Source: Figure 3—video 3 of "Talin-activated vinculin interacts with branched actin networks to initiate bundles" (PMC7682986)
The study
The authors mix purified proteins on glass, with no cells, to test how full-length human vinculin, a cell-adhesion protein that can bind actin, acts on the organisation and dynamics of actin filaments. Vinculin alone is auto-inhibited; a talin fragment, VBS1, is added to activate it.

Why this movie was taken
It belongs to the experiments that follow single filaments. Actin monomers (0.8 µM, Alexa 647) polymerise in a passivated flow cell with 300 nM VBS1-activated vinculin (Alexa 488). The caption lists no Arp2/3 complex, the branching factor used in other movies. Imaging is by TIRF microscopy, which shows only what lies close to the glass. Left panel: actin, white. Right panel: the same field, full-length (FL) vinculin, green. Red arrows mark barbed (fast-growing) filament ends and green arrows pointed ends; blue and yellow arrows mark places the authors want watched. The printed clock runs from 00:00 to 09:45, apparently min:s. Scale bar 5 µm.

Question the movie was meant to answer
How do the shape, contacts and growth of actin filaments change over time with activated vinculin present, and where does vinculin appear?

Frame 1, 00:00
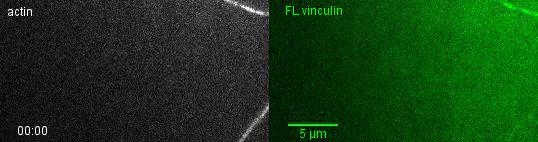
Purified actin monomers are assembling into filaments near the glass, with activated vinculin free to bind them and no cell or other actin regulator listed. At 0.8 µM, actin is well above the critical concentration known for barbed ends and close to that for pointed ends, so barbed ends should do nearly all the growing, roughly a micrometre per minute if nothing interferes. Full-length vinculin normally folds its head onto its tail and hides the tail's actin-binding surface. VBS1 binds the head and loosens that clasp. In other work, exposed tails bind filament sides, and tails that pair can crosslink filaments into bundles. The experiment asks what the whole activated protein does to individual filaments: their path, their contacts and their elongation.

The system is at an early, sparse stage: two actin segments reach in at one side, and the rest of the field holds only a haze, probably unassembled monomer and noise. Vinculin already lies along the upper, brighter segment, but is barely detectable on the lower one. The upper segment may therefore be a bundle, though one frame cannot show this, and uneven illumination makes vinculin levels hard to compare across the field. Neither filament's polarity nor its growth can be read yet.

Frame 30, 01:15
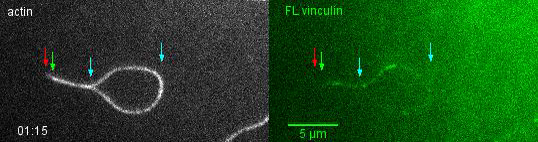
A long actin filament has settled onto the glass and folded back on itself, so that its own two ends now lie side by side. The visible contour rises from about 10 µm on first appearance at 00:45 to about 27 µm at 01:15, far faster than polymerisation allows, so most of this filament probably formed in solution and came down into the illuminated layer.

The marked barbed and pointed ends sit together at the tip of a brighter, double stem, which means the paired strands run antiparallel. They separate at the junction into a single-filament loop. Closing such a loop costs bending energy, so something must hold the stem. Vinculin now lies along it and could crosslink the strands, though a crowding agent, if present, could also press them together. Vinculin's brightest patch is on one loop arm, so vinculin also binds unpaired filament. One frame cannot show whether the fold is stable.

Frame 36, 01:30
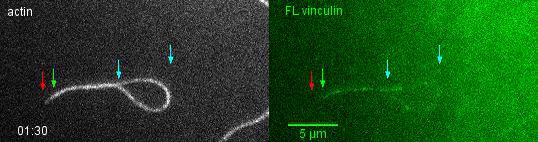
The folded filament is zipping itself up: the antiparallel stem lengthens from about 4 to 7 µm in 15 s, while the loop shrinks from roughly 18 to 12 µm around. The total contour stays close to 27 µm, so the stem has grown mainly by drawing in both loop arms, with little new polymer needed. The junction advances about 3 µm, far faster than a barbed end could grow.

Each micrometre of pairing bends the remaining loop more tightly, so contact between the strands must repay that cost. Vinculin could fill this role: it lies along the lengthened stem and runs about 1 µm past the junction along one arm, with fainter spots on the loop. Bound vinculin may have captured the opposite strand as thermal motion brought it close, but vinculin beyond the junction shows that its presence alone does not close the arms. Crowding could still contribute. The barbed end extends about 1 µm past the pointed end, probably unpaired, but growth and strand sliding cannot yet be separated.

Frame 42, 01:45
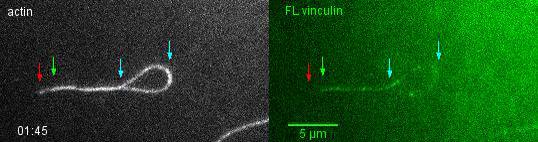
The zipping has nearly stopped. The paired stem from the pointed end to the junction stays close to 7 µm and the loop at about 12 µm, whereas the junction had advanced about 3 µm in the previous 15 s. The loop still swings to the other side of the stem axis, so it is not firmly stuck to the glass. The arms therefore keep fluctuating while the stem holds, as expected for crosslinked strands. The pause may mean that the bending cost now nearly matches the gain from pairing, or that the strands await another capture.

Vinculin starts near the pointed end, lines the stem and still continues about 1 µm past the junction along one arm, with fainter spots on the loop. That vinculin-coated arm has stayed open for 15 s, which fits strands waiting for a chance encounter.

The barbed-end overhang lengthens by about 0.4 µm, consistent with unblocked growth, though some strand sliding is possible. Vinculin is not detectable on it.

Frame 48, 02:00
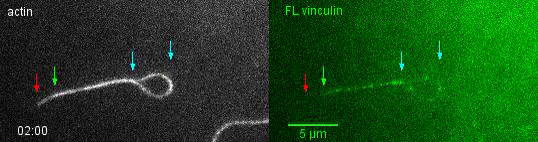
The antiparallel fold has resumed zipping after its pause. From pointed end to junction the paired stem grows from about 7 to just over 8 µm, while the loop shrinks from about 12 to 9-10 µm. Each micrometre of stem consumes two of loop, so existing strands are being paired. The junction advances toward the loop's nearly stationary far end, so zipping proceeds in steps. The bending cost had therefore not yet balanced the gain from pairing; waiting for another capture fits the pause better.

Vinculin is brightest at the stem's loop end, up to the junction. The vinculin-coated stretch that ran past the junction along one arm has probably been drawn into the stem, where its tails could now hold both strands. Spots persist on both arms, possible sites for the next capture.

The barbed-end overhang lengthens from about 1.4 to 1.9 µm and bends away from the stem, as an unpaired strand can. The rate is again compatible with unblocked elongation, with vinculin still undetectable there.

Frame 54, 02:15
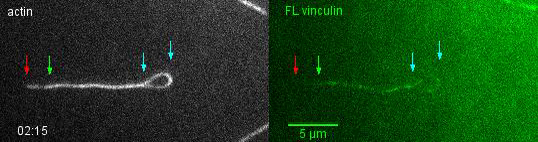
The fold keeps zipping, and the loop is now tight. From pointed end to junction the stem grows from just over 8 to about 9.5 µm, while the loop shrinks from about 9 to 7 µm. That is close to the two-for-one exchange expected when existing arms are paired. The far turn now bends with a radius of roughly 0.7 µm, far below actin's persistence length of around 10 µm, so the stem contacts must hold against a steeply rising bending cost.

Vinculin runs along most of the stem and up one loop arm past the junction, with a faint spot near the far turn. Crosslinks made by this vinculin probably resist reopening, although the moving fold blurs exact matching between channels.

The barbed-end overhang gains another 0.4 µm or so, still compatible with unblocked elongation and without detectable vinculin. Bright actin segments now reach in at two corners, and vinculin is visible on the upper one.

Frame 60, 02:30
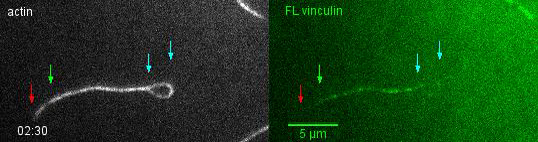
The antiparallel fold zips a little further. From pointed end to junction, the stem grows from about 9.5 to just over 10 µm, and the loop shrinks from about 7 to 6 µm and becomes rounder. The gain is slightly smaller than in the previous interval, perhaps because bending cost climbs steeply as the loop shrinks; measurement error makes that tentative.

The stem's free half has meanwhile swung by a few micrometres into a smooth curve, so it is only loosely held to the glass. Its strands stay together up to the pointed end instead of splitting, which suggests that the contacts tolerate thermal bending. Vinculin lies along much of this curved stem, brightest just behind the junction and faint on the loop, as expected if it links the strands and helps keep the loop from reopening.

The barbed-end overhang, still without detectable vinculin, curves with the stem. Its length, a little over 2 µm, shows no clear gain; one such interval does not establish that growth stopped, and the dim tip may be lifting from the glass.

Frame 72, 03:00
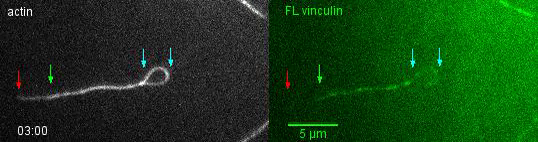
The fold has stopped zipping and may have reopened slightly. The paired stem now measures about 9.5 µm, against just over 10 µm at 02:30, while the loop enlarges from about 6 to nearly 7 µm. The junction drifts back toward the pointed end in both 15 s steps, but the pointed end is hard to place, so the reopening is tentative. A small retreat is what strongly bent arms would cause by pulling at the last contacts, with crosslinks there releasing and rebinding. My earlier view that vinculin resists reopening therefore needs softening: contacts near the junction probably turn over, while most of the stem stays paired.

Vinculin still lines the stem and is brightest just behind the junction, where the strands are pulled hardest apart; it faintly traces the loop.

The barbed-end overhang has lengthened to about 3 µm, so growth continues and the earlier lack of gain was not an arrest. It still has no detectable vinculin. The stem has also straightened, confirming that it moves freely.

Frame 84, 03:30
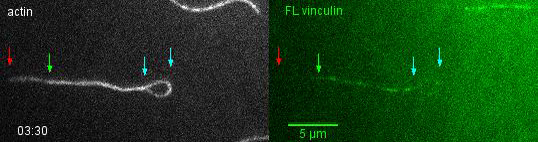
The fold has stalled in a near-balance rather than continuing to open. The stem stays at about 9.5 to 10 µm and the loop just under 7 µm, so the retreat I suggested at 03:00 was probably a fluctuation or measurement error. With the loop this tight, further pairing probably costs about as much bending energy as new contacts repay. The contacts tolerate large motion: the loop swings to the other side of the stem axis by 03:15, and the stem bends afresh by 03:30 without splitting.

Vinculin stays along the stem in patches whose spacing barely changes, with a persistent one just behind the junction. This fits crosslinking sites that stay occupied, although individual molecules could still exchange.

The barbed-end overhang grows from just over 3 to about 4 µm. With stem and loop nearly unchanged, this favours added subunits over strand sliding. The rate, roughly 1.5 µm per minute since 01:45, shows no sign of capping, and vinculin remains undetectable on the overhang.

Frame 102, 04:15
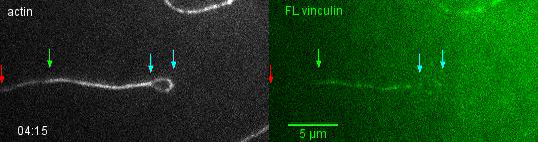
The antiparallel fold has held near its balance point, then taken a small step further closed. The stem and loop barely change until 04:00. By 04:15 the junction has advanced about 0.4 µm, bringing the stem to just over 10 µm and shrinking the loop from just under 7 to about 6 µm. That roughly matches the two-for-one exchange of pairing, but it only returns the fold to its 02:30 state, so a thermal fluctuation about the balance remains possible.

Vinculin stays along the stem to near the junction, with faint spots on the loop, so bound vinculin is available on the unpaired arms. By 04:15 it looks weak in the last micrometre before the junction, where the newest contacts may hold few crosslinks.

The barbed-end overhang grows from about 4 to at least 5 µm and now reaches the field edge, so later lengths will be minima. It bends sharply at 04:00 and then relaxes, as a flexible single filament would, still without detectable vinculin.

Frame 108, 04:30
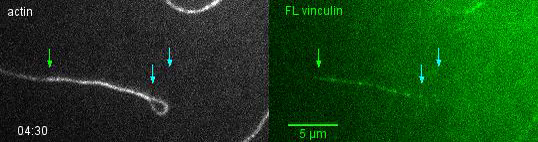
The antiparallel fold keeps the small gain it made by 04:15 but does not zip further. The stem remains just over 10 µm and the loop shows no change beyond measurement error, so one more interval without retreat slightly weakens the idea of a momentary fluctuation. Meanwhile the stem's loop half swings sideways by more than a micrometre. The loop now hangs to one side, with one arm continuing nearly straight from the stem and the other turning sharply away at the junction. That arm should pull hard on the last contacts, yet the strands stay together.

Vinculin remains patchy along the stem and is now faintly detectable closer to the junction, where it looked weak before. This may reflect new binding in the recently paired stretch, but the signal is near background.

The barbed-end overhang still runs out of the field, so its growth can no longer be measured; vinculin is undetectable on its visible 5 µm.

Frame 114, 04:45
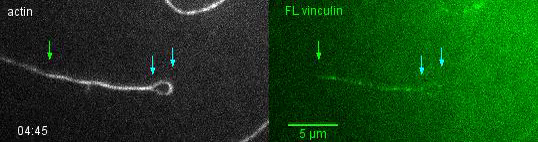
The antiparallel fold keeps its pairing while its loop relaxes into a more even shape. The stem stays at about 10.5 µm and the loop at roughly 5 to 5.5 µm around, unchanged within error, although the stem's loop half swings back and flattens. The arm that turned sharply at the junction has eased, and both arms now splay about equally, so the bending load is probably shared between them. The loop's sideways tilt was therefore a thermal excursion that the contacts survived.

Vinculin is clearer along the last 3 to 4 µm of stem and now reaches the junction, with faint spots on the loop. This supports binding in the recently paired stretch, though that stretch may simply lie closer to the glass.

A short, faint actin stub appears beside the stem, about 4 µm from the pointed end. It could be a small filament touching or captured there; with no Arp2/3 listed, a branch is unlikely. The barbed-end overhang still leaves the field, without detectable vinculin.

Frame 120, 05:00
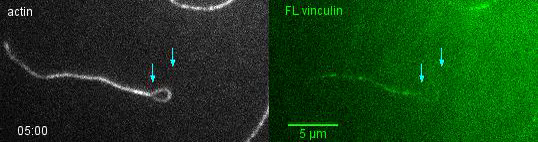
The antiparallel fold holds its pairing through another large bend, and its growing end has swung back into view. The stem is still about 10.5 µm and the loop roughly 5.5 µm, so the fold stays near its balance while the stem flexes into a shallow S without its strands separating. Actin in the last micrometre or so before the junction is about a fifth brighter than at 04:45. An extra strand may have started there, or the stem may simply lie closer to the glass; one frame cannot tell.

The barbed-end overhang now curls sharply away where the stem begins. Single filament therefore gives way to the stiffer pair there, although the pointed end is now inferred from the drop in actin brightness. The visible overhang is about 5.5 to 6 µm, against about 4 µm at 03:30, a little over 1 µm per minute. That suggests continued uncapped elongation, and it is a minimum if the tip rises from the glass.

Vinculin lines the stem in patches nearly to the junction, faintly marks the loop and remains undetectable on the overhang. The loop is single-stranded too, so pairing alone may not decide where vinculin sits. The short actin stub is gone, which fits a transient contact.

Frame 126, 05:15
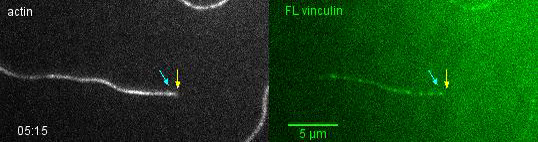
The antiparallel fold has lost its loop, most likely because the strained actin snapped and the freed arms zipped together. The loop measured about 5.5 µm around at 05:00; by 05:15 the bundle runs straight on to a tip about 2.7 µm beyond the old junction. That is half the loop, as two paired arms would give, and an unbroken hairpin this narrow would cost enormous bending energy. The break itself falls between frames, and photodamage may have helped.

Actin behind the old junction has changed too. The bright stretch seen at 05:00 now covers about 2 µm, is up to a third brighter than the pair was, and ends abruptly at the old junction, where actin falls back to about two-strand level. A third strand therefore probably lies along the pair. It could be a second broken loop end growing back along the stem, or another filament captured there.

Vinculin spots dot the new stretch almost to the tip. Their total is about what the two loop arms carried together, so closure need not have recruited more, though this vinculin may now link the arms. The original barbed-end overhang again leaves the field.

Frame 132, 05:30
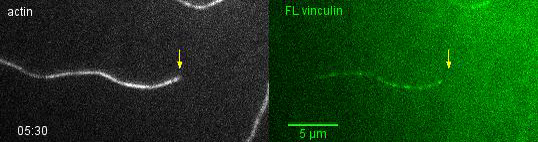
The former fold now behaves as a stable antiparallel bundle, which strengthens the view that its loop broke rather than turned edge-on. The loop end swings nearly 2 µm sideways and curves smoothly, yet no opening reappears, so the newly joined arms stay together through the bend. From the inferred pointed end to the tip, the bundle measures about 13.5 µm, at most 0.5 µm longer than at 05:15 and barely beyond error.

The bundle is probably not two filaments throughout. The brighter stretch behind the old junction persists for a second frame, still about 2 µm long and sharply bounded at that junction, so it is more than a momentary dip toward the glass. A third strand there remains the simplest reading.

Vinculin spots remain along the newly joined stretch, as expected if crosslinks hold it, and fade roughly half a micrometre before the tip, where actin also dims. One broken arm probably outreaches the other there. The broken arm whose barbed end faces the tip should be able to elongate, but growth is not yet clear. The original overhang still runs out of the field, with almost no vinculin.

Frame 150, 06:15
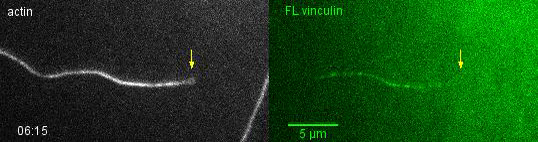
The break has probably left a growing barbed end. The bundle's free tip gains about 1 µm of contour over 45 s, compatible with the roughly 1.5 µm per minute measured earlier on the original overhang. The start of the vinculin-lined pair hardly moves, so sliding of the whole bundle is unlikely, and an intact hairpin could not extend this way.

A second end is growing in the opposite direction. The bright three-strand stretch extends from the old junction back toward the pointed end, its front moving from about 8 to 6.5 µm from that end, while its other edge stays at the old junction. This rate also matches a barbed end, so a new filament is elongating along the side of the pair. By 06:00 the outer part of the original overhang has brightened as well, possibly because another filament has joined it from outside the field.

Vinculin spots stay where they were and do not extend with the third strand's front. Vinculin also fades about 1.5 to 2 µm before the tip, so newly grown actin stays nearly bare. Brighter background near the tip could hide sparse binding.

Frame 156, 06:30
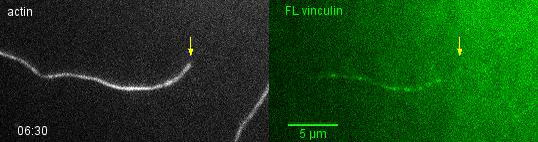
The bundle is bending rather than sliding. Its free end swings sideways by about 1.7 µm into a smooth curve, while the point where the overhang meets the pair and the vinculin spots along the pair hardly move. The strands show no splitting, so the contacts tolerate this thermal bending as they did earlier ones. The contour gains about 0.5 µm at most, compatible with growth of the probable new barbed end but hard to separate from error.

The third strand still covers the stretch from the old junction to about 6.5 µm from the pointed end. On the overhang, the brightening now reaches to within about 2 µm of the pair, so a second filament is probably growing along it toward the bundle.

The tip is sharper and brighter than at 06:15, so its earlier dimness was probably due partly to rapid motion or lifting from the glass. Vinculin marks the pair in patches and fades about 2 µm before the tip. It does not visibly increase where the extra strands have joined, which suggests that added actin brings little vinculin with it.

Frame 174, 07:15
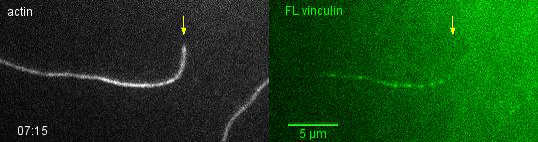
Three actin ends now appear to be growing in this bundle. The free tip advances by about 1.3 µm in 45 s, close to 1.7 µm per minute, while the start of the vinculin-lined pair stays put, which favours polymerisation at the probable new barbed end over sliding. The third strand's front moves from about 6.5 to just over 5 µm from the pointed end, the pace and steadiness of another barbed end running along the pair. The brightening on the original overhang moves the other way and is now within about 1 µm of the pair.

The last distinct vinculin spot barely moves as the tip advances, so the nearly bare stretch beyond it lengthens from about 2 to 3.5 µm. The partner's broken end should be a pointed end, which hardly grows at this actin concentration, leaving new actin unpaired there. By 07:15 this stretch bends through nearly a right angle, as one flexible filament can; a thermal swing probably caused the bend.

The third strand is paired from the start, yet vinculin does not rise along it. Vinculin therefore seems to stay with the original filament rather than to follow pairing as such.

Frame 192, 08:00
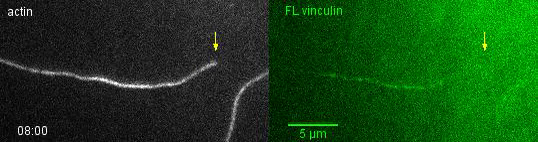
The single-filament end has sprung back from its sharp bend and kept growing, so that bend was a thermal swing, as I guessed. Its near right angle opens into a gentle curve by 07:30. The contour beyond the last distinct vinculin spot still lengthens from about 3.5 to 4.5 µm in 45 s, roughly 1.5 µm per minute, again supporting polymerisation at the probable new barbed end.

The third strand's front advances from just over 5 to about 4 µm from the pointed end. The overhang has now brightened up to the start of the pair, and it has become much steadier: near the field edge it wanders by about 0.3 µm, against nearly 2 µm before 07:00. A second filament joining it would stiffen it in this way, though surface contact could also steady it.

Vinculin still stops at nearly the same place near the tip while actin extends past it, and the doubled overhang remains nearly bare. By 08:00 its spots are dimmer, probably through movement or exchange.

The gap to the neighbouring filament narrows from roughly 8 to 3.5 µm, mainly because the tip swings toward it, although the neighbour also bends. A faint vinculin streak appears to lie along the neighbour.

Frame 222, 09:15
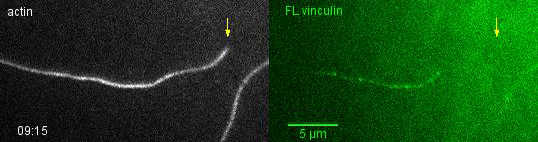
The single-filament end keeps growing while it samples the space around it. Beyond the last distinct vinculin spot the actin lengthens from about 4.5 to 6 µm in 75 s, a little over 1 µm per minute, so the likely new barbed end remains uncapped.

Two added strands are meanwhile closing on each other along the bundle. The front from the old junction moves from about 4 to 2.5 µm from the pointed end. The one that ran along the overhang passes onto the pair and covers its first 1 to 1.5 µm. Continuing at a similar pace across that boundary favours a growing filament over the overhang merely settling toward the glass.

The flexible end flicks toward the neighbouring filament at 08:30, comes within about 0.7 µm of it at 08:45, then swings away by 09:00. That is close to the resolution limit, so a brief touch cannot be excluded, but no capture lasts. A bare end that meets another filament may lack the vinculin needed to hold it.

Vinculin spots keep their places, and the signal still ends where the original paired actin ends. Its spots are clearer than at 08:00, so the earlier dimming was probably more movement or exchange than bleaching.

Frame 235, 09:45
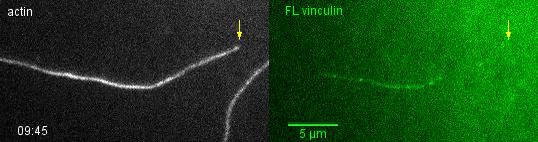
The growing end remains an unpaired filament and keeps extending. Beyond the last distinct vinculin spot, actin lengthens from about 6 to 7 µm in 30 s. Much of the apparent advance comes from this flexible end straightening, but the gain shows no sign of capping. It swings to about 1.7 µm from the neighbouring filament by 09:30, then retreats without visible contact.

The two added strands have now met. Their fronts come together about 2 to 3 µm from the pointed end, where actin becomes brightest at 09:45, so they probably overlap there. The whole original pair now appears to carry at least one extra strand.

Vinculin keeps nearly the same end boundary and its spots stay in place, so the original contacts outlast the bending. It has not risen where strands were added, and the thickened overhang is still nearly bare.

By the movie's end, a self-folded filament has probably broken, zipped shut and become the core of a thicker bundle as new actin grew along it. Vinculin marks the original filament and probably crosslinks its antiparallel halves. It does not visibly follow the newer strands, so what holds those in the bundle is unclear, and exposed barbed ends still elongate.

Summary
Purified actin elongates from its barbed ends while VBS1-activated vinculin, with its actin-binding tail exposed, binds filaments. At 01:15 a long filament, probably formed in solution, lies folded on itself with its ends side by side, making an antiparallel stem and a loop. The stem zips in steps from about 4 µm to just over 10 µm by 02:30, drawing in the loop arms. It then hovers near a balance until 05:00, probably because further bending costs what new contacts repay. By 05:15 the loop is gone and the bundle is longer by about half the loop's contour, so the actin probably snapped and the arms zipped. From 05:30 the free tip grows at about 1.5 µm per minute, reaching about 7 µm beyond the vinculin-lined pair. The bundle also thickens. A bright front leaves the old junction by 05:00–05:15 and runs toward the pointed end at about 1.5 µm per minute. From about 06:00 another advances along the original overhang at about 1.3 µm per minute. They meet by 09:45, so extra filaments have probably grown along the core. Vinculin stays on the original filament.

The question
The movie answers it partly. Shape and contacts are clear: a folded filament zips into an antiparallel pair (01:15–02:30), stalls, loses its loop (05:00–05:15), stays paired through large bends and gains strands. Growth continues at the original barbed end (01:30–03:30), at the probable new one (05:30–09:45) and along the bundle, so none of these ends appears capped. That fits the weak capping reported for full-length vinculin elsewhere [PMC11532549]. Vinculin lines the stem, is weaker on the loop, and is near background on newly grown actin, whether single or bundled. Extra strands add no measurable vinculin, so pairing alone does not set where it sits. That vinculin causes the pairing is not shown. There is no matched vinculin-free control, since the companion vinculin-free movie contains Arp2/3, and crowding could contribute. The break itself, and the origin of the added strands, were not seen.

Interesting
1. The stalled loop may work as a force gauge. With a persistence length near 10 µm, a 5–6 µm loop implies pairing worth roughly 10–15 kT per µm of stem, suggesting sparse or weak links. Confidence is moderate, as equilibrium is assumed. Test: measure stalled loops across vinculin concentrations, with and without any crowding agent.

2. A strained loop may seed a thicker bundle. The third strand starts where the loop met the stem, so it could be a broken loop arm growing back, or a captured filament. The brightening begins by 05:00, before the loop is lost, so more than one break is possible. Test: image faster, vary the light dose, and mark new actin with a second label.

3. Newly grown actin stays nearly bare even after minutes inside the bundle, and parts of the overhang are over 6 minutes old. Pairing or a short delay in ageing therefore explains the pattern poorly. Vinculin may have loaded earlier and exchanged little, or active vinculin may have become scarce. In the companion movie with Arp2/3, vinculin marks single young branches, so unpaired actin can bind it. Confidence is moderate because illumination is uneven. Test: add fresh vinculin late, and measure recovery after photobleaching on old and new strands.

